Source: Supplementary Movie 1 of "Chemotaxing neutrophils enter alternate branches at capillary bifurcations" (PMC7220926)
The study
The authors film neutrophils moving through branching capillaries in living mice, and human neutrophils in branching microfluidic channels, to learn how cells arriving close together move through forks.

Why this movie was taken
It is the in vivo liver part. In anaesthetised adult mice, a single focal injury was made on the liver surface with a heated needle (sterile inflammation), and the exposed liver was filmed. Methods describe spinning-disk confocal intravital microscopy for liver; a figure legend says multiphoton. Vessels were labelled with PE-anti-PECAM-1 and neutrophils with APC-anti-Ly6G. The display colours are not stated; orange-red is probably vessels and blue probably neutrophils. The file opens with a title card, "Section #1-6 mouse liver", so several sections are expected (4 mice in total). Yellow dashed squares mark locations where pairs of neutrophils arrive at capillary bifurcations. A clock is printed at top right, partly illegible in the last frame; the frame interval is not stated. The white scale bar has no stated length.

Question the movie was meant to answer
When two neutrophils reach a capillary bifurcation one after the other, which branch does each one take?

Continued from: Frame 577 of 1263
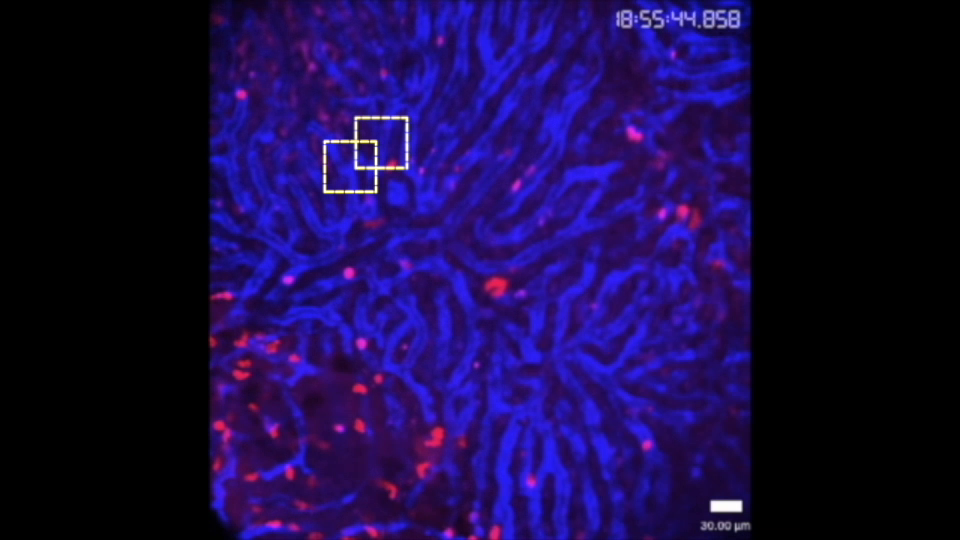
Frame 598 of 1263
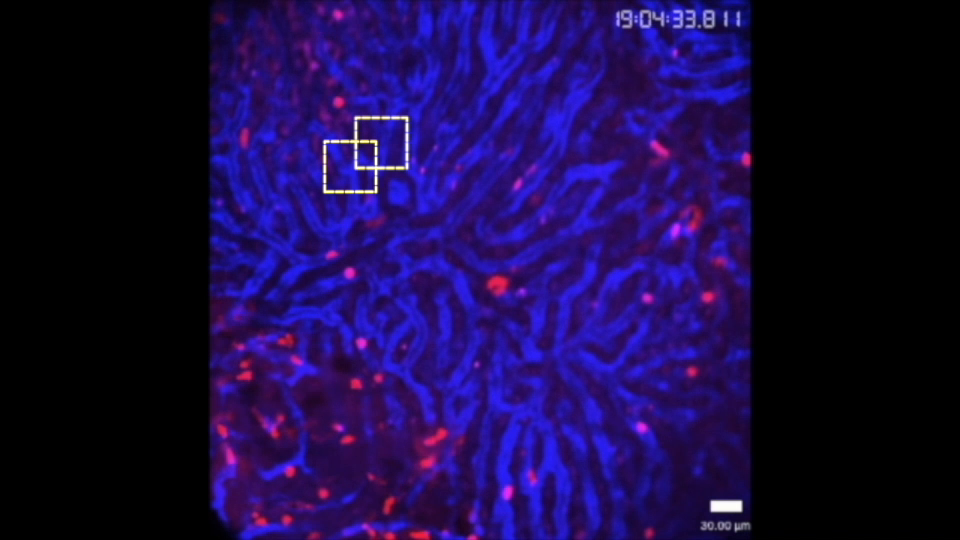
Over these nine minutes a marked fork carries a close neutrophil pair that parts. The cell waiting at the fork's edge probably enters it within about 75 seconds, and by 18:57 two Ly6G-labelled bodies lie there side by side. They draw apart while still touching at 18:59, lie in separate, roughly parallel sinusoids by 19:01, and are about 60 µm apart by 19:03, one having turned off along a cross-vessel while the other continues on the far side. Their exits therefore differ, and following both cells over these steps is reasonably secure. One leaves slightly ahead, but which arrived first is not seen, so this shows divergence rather than a follower's reply to a leader.

Elsewhere, sinusoids permit very different speeds. One neutrophil creeps about 17 µm toward a convergence of vessels, roughly 2 µm per minute, another advances at nearly 5 µm per minute, others appear or vanish between consecutive views, probably through faster crawling or brief arrest from flow, and the large cell stays put. The PECAM-1-poor region keeps its mobile crowd, so retention there continues.

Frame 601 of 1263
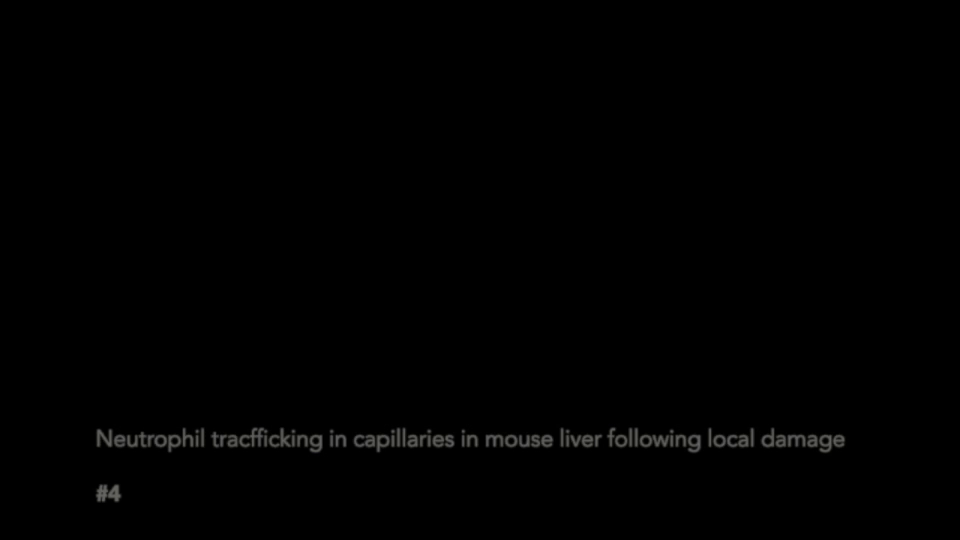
The liver is out of view again: section 3 has ended and a card introduces section 4, also after local damage, so no neutrophil chooses a branch in this interval. When last seen, at 19:04:33, section 3's neutrophils were still crowded in the PECAM-1-poor region and sparse among the intact sinusoids, with both marked forks empty of clear cells. Retention there had therefore not begun to resolve.

So far, the marked pairs lean toward parting. Section 1 parts at all three forks, with the arrival order visible at two, and sections 2 and 3 each show a parting without a secure leader; at section 3's other fork the follower's exit was not seen. Later cells also reuse a branch, as the third cell did in section 1. Chance alone would split about half of all pairs between two equal branches, so a leader's influence would show only as a bias across many traced pairs.

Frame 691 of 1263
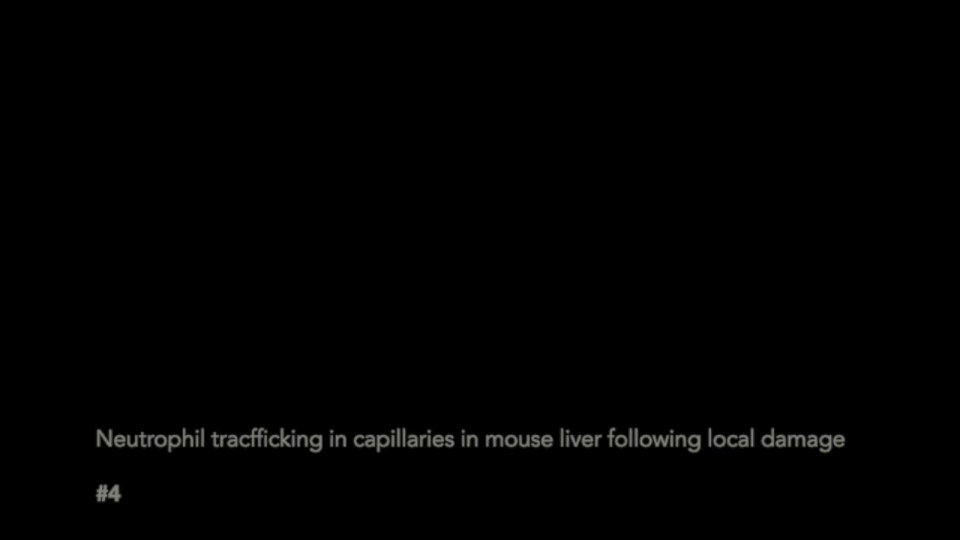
The liver is still out of view, with only the section 4 card showing, so no neutrophil can be followed to a fork and the interval adds nothing about recruitment or branch choice.

The chance comparison I gave earlier holds only for forks with equal branches. If one branch is wider, carries more flow or lies up the chemokine gradient, neutrophils that ignore each other would still mostly pick the same one, and fewer than half of pairs would split. Sharing a branch is therefore weak evidence that a follower is drawn after its leader. Splitting in well over half of pairs would be harder to get from independent cells, and would point to the leader making its branch less favourable. The marked forks were chosen by the authors, so they illustrate the behaviour but cannot give its frequency.

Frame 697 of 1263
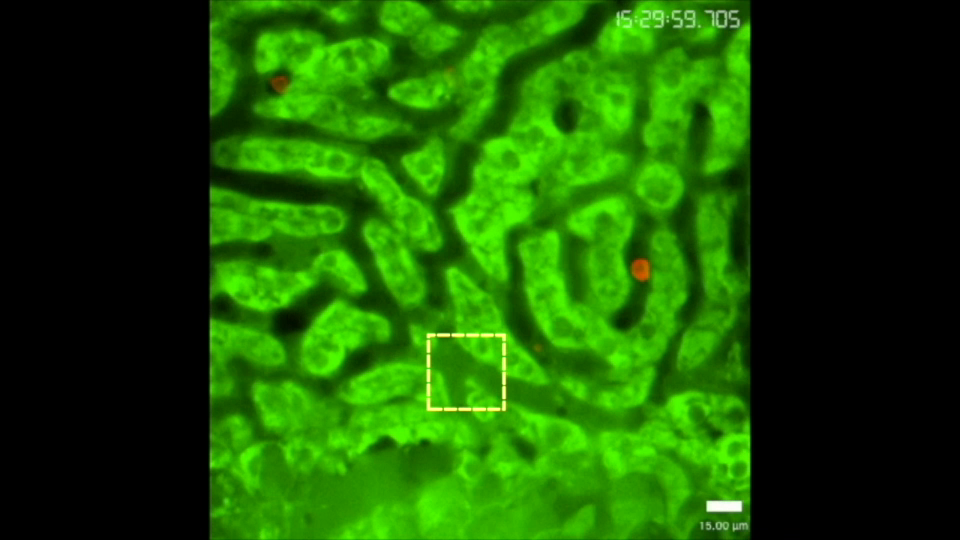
At this fourth site, few neutrophils have reached the tissue: two compact cells, each about 8 µm across, lie in or beside sinusoids in a field roughly 0.23 mm wide. Even allowing for the smaller area, that is sparser than sections 1–3, so recruitment is probably early, although a thin optical slice could also miss cells. Their rounded shape suggests brief arrest or carriage by blood more than stretched crawling, but there is no motion yet to decide.

The contrast differs here. Hepatocyte plates are bright around their nuclei, probably from autofluorescence or a reporter, and sinusoids appear as darker gaps, so the PECAM-1 reading does not carry over.

Along one side, the orderly plates give way to ragged, vacuole-like cells and a structureless zone. This may be the burn edge, though a large vein is possible. The marked fork lies about 30 µm away and holds no neutrophil, so whichever cell arrives first could be identified as leader.

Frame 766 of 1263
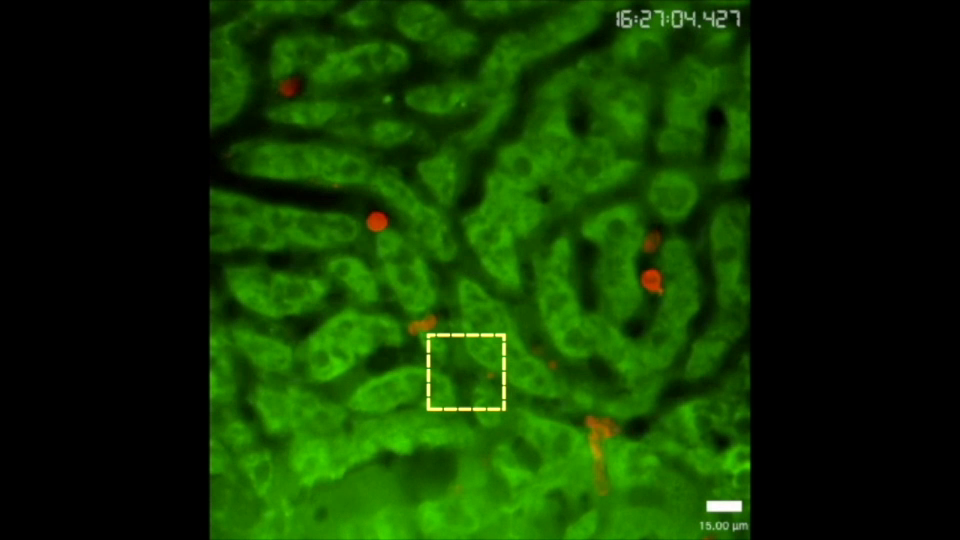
Recruitment at this site remains light and rises unevenly over 57 minutes, from two Ly6G-labelled neutrophils to about six. Cells in the sinusoids away from the ragged zone are mostly compact; those near it are often stretched. One crawls along a sinusoid toward the zone from about 15:47 and a stretched cell lies inside it by 16:02, and at 16:27 one cell, or two in contact, extends about 30 µm into its edge. This fits neutrophils polarising and crawling toward attractant from damaged tissue, and supports the burn-edge reading.

The marked fork resolves a leader and a follower. A single cell passes it toward the ragged zone around 15:50–15:55. Then two arrive together from the intact side and by 16:07 lie in line. The leader leaves into the ragged zone by 16:10, the way the earlier cell went; the follower, still in the fork, turns instead along the sinusoid at the zone's margin by 16:12 and moves away along it. The follower thus takes the branch its leader left free, as expected if the leader's body or attractant uptake made its own branch less favourable, though one pair cannot show that cause.

My inference of brief arrest was wrong for the neutrophil in the curved sinusoid: it held its place throughout, so roundness does not exclude firm adhesion or trapping.

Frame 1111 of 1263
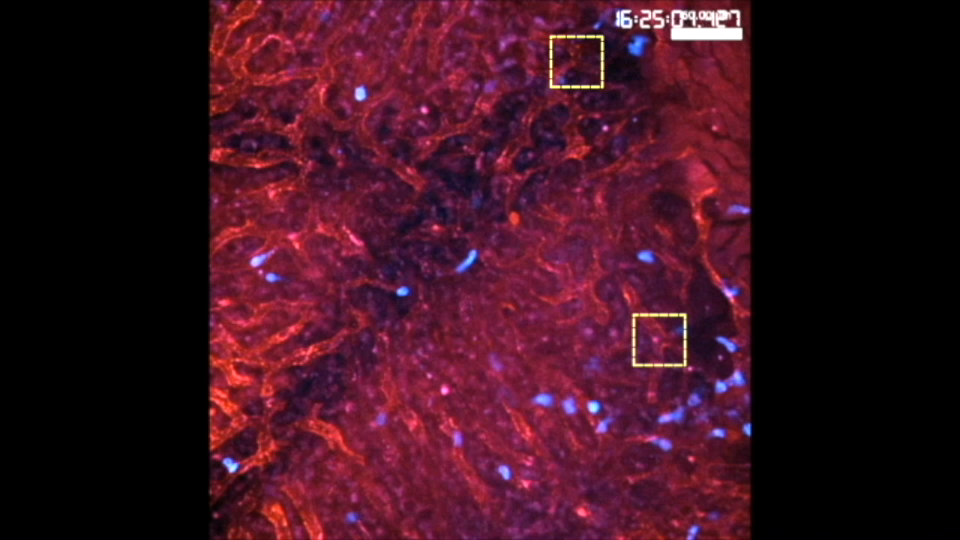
Before this view, section 5 showed the tissue next to section 4, filmed over the same period (15:30–17:32): the same hepatocyte plates and the same round neutrophil, still lodged in its curved sinusoid, are visible in both. Recruitment there turned into invasion, with the damaged strip going from almost no neutrophils to about eight by 17:00 and the crowd later lying deeper in it. At a marked fork inside the strip, a pair that entered by 16:27 parted by 16:34, one cell going deeper and one along the edge. A later pair did not: one neutrophil turned along the edge by 16:49 and the next followed it by 17:02 while it was still just ahead. A leader in a branch does not always exclude a follower.

Section 6 is a different site, labelled mouse 4. About 30 Ly6G-labelled neutrophils are in view, and PECAM-1 again outlines the sinusoids. Roughly half gather below a dark, vessel-poor space that borders a smooth, creased zone without sinusoids. That zone is probably burned, coagulated tissue, with neutrophils held along its margin by local attractant, though a tissue fold and a large vein could look similar. Farther away, neutrophils lie singly; one is a curved rod, as expected in a narrow sinusoid. The two marked forks hold only faint Ly6G signal, so no leader can be assigned.

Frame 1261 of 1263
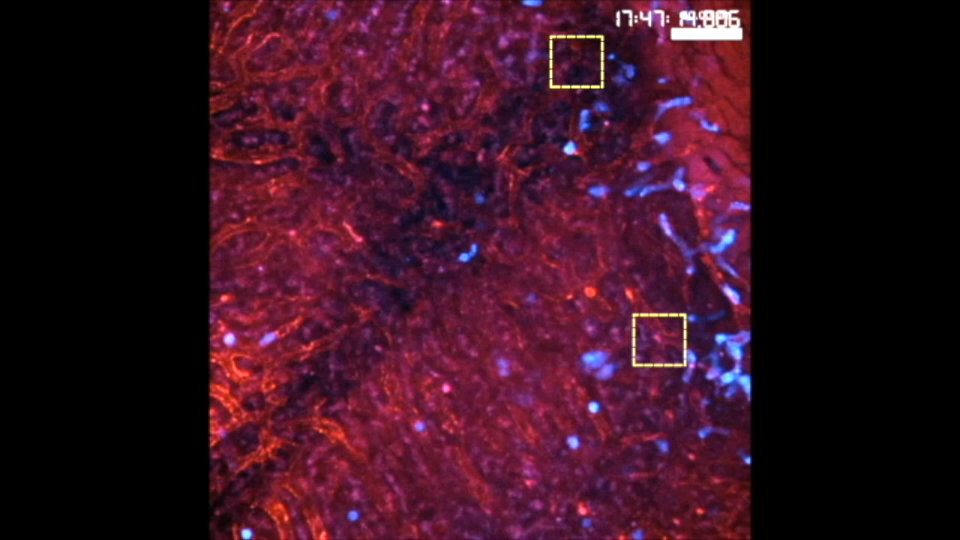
Over these 82 minutes neutrophils concentrate along the margin of the creased zone, while the tissue farther away stays sparsely occupied by mostly compact cells. Crowding at the lower margin becomes a net of touching, elongated neutrophils around unlabelled cores by about 17:18, probably by swarming or by packing into sinusoids around hepatocytes. Recruitment then extends along the margin, and several stretched cells lie over the zone itself by 17:34. This strengthens the burn reading. One distant rod-shaped neutrophil bends but keeps its place throughout, so firm adhesion or trapping persists outside the target.

Both marked forks carry pairs with a clear order, and in both the follower leaves by the leader's side. At the upper fork, the leader briefly puts out two protrusions, as if probing two paths, and leaves toward the wound around 16:45; the follower comes up behind it by 16:49 and then stalls just outside the fork. At the lower fork, the leader leaves toward the wound by about 17:36 and the follower takes the same way by about 17:42, meeting it just beyond. Attractant from the wound, or from cells already massed there, probably outweighed any effect of the leader, although side branches are too faint to be sure that each fork offered two open paths.

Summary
After a focal burn, the liver recruits neutrophils through its sinusoids, narrow branching vessels in which a crawling cell nearly fills its path. Earlier work on thermal liver injury attributes this to ATP, formyl peptides, chemokines and adhesion through Mac-1 (PMC6764082). Where clocks are printed, they give time of day, not time since injury. Section 1 held about a hundred neutrophils, which massed around a PECAM-1-poor zone (frames 193–247). In section 2, scattered cells quickly formed a lasting ring (346–400). In section 3, a crowd persisted in a PECAM-1-poor region until 19:04, while other neutrophils crawled at about 2–6 µm per minute or stayed put. Sections 4 and 5 are neighbouring views of one site: the first rose from two cells to about six in 57 minutes, and in the second neutrophils invaded a damaged strip, reaching about eight by 17:00 (865–1012). In section 6, neutrophils netted together beside a smooth, probably burned zone by 17:18, then spread along and over its margin. Across sites, sparse passage through sinusoids coexisted with retention near probable damage, and no crowd clearly dispersed.

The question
In most traced pairs the two neutrophils take different branches, but not in all. The follower visibly takes the branch its leader left free at two forks in section 1 (205–235) and in section 4 (742–757). Pairs also part at section 1's third fork (232–241), in section 2 (367–379), in section 3 (580–595) and in section 5 (934–949), without a secure leader. At section 3's other fork the follower's exit is not seen (508–517). Followers share the leader's exit in section 5's later pair (958–976) and at both section 6 forks (1126–1162, 1222–1252), all close to damage, where side branches are hard to see. Alternation is therefore the commoner outcome here but not absolute. The forks were selected, so they cannot give its frequency, and nothing in the movie reports whether plugging, attractant uptake or chance causes it.

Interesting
1. Neutrophils form rings or nets around unlabelled cores (sections 2 and 6). They may be swarming around dying cells, as LTB4 relay drives in other wounds (PMC7372224), or packing sinusoids around hepatocytes. I am confident of the arrangement but unsure of its cause. Label dead cells and vessel lumens, then block the LTB4 receptor BLT1.

2. Some neutrophils hold their place while others move; one stays lodged in a curved sinusoid for two hours, seen in both sections 4 and 5, and another stays for 82 minutes in section 6. They may be firmly adherent or mechanically trapped, and could divert flow and later cells. Persistence is secure, the mechanism unknown. Track flowing plasma and red cells, then block Mac-1, integrin αMβ2, on which adhesion in thermal liver injury depends more than on CD44 (PMC6764082).

3. Followers share the leader's exit mainly beside damage (sections 5 and 6), and part mainly in sinusoids farther out. A strong attractant near the wound may override the leader's effect, or those forks may have only one open path. The contrast rests on few pairs. Score many pairs against distance from the wound, with a lumen dye to show open branches and a follower-gap measurement.

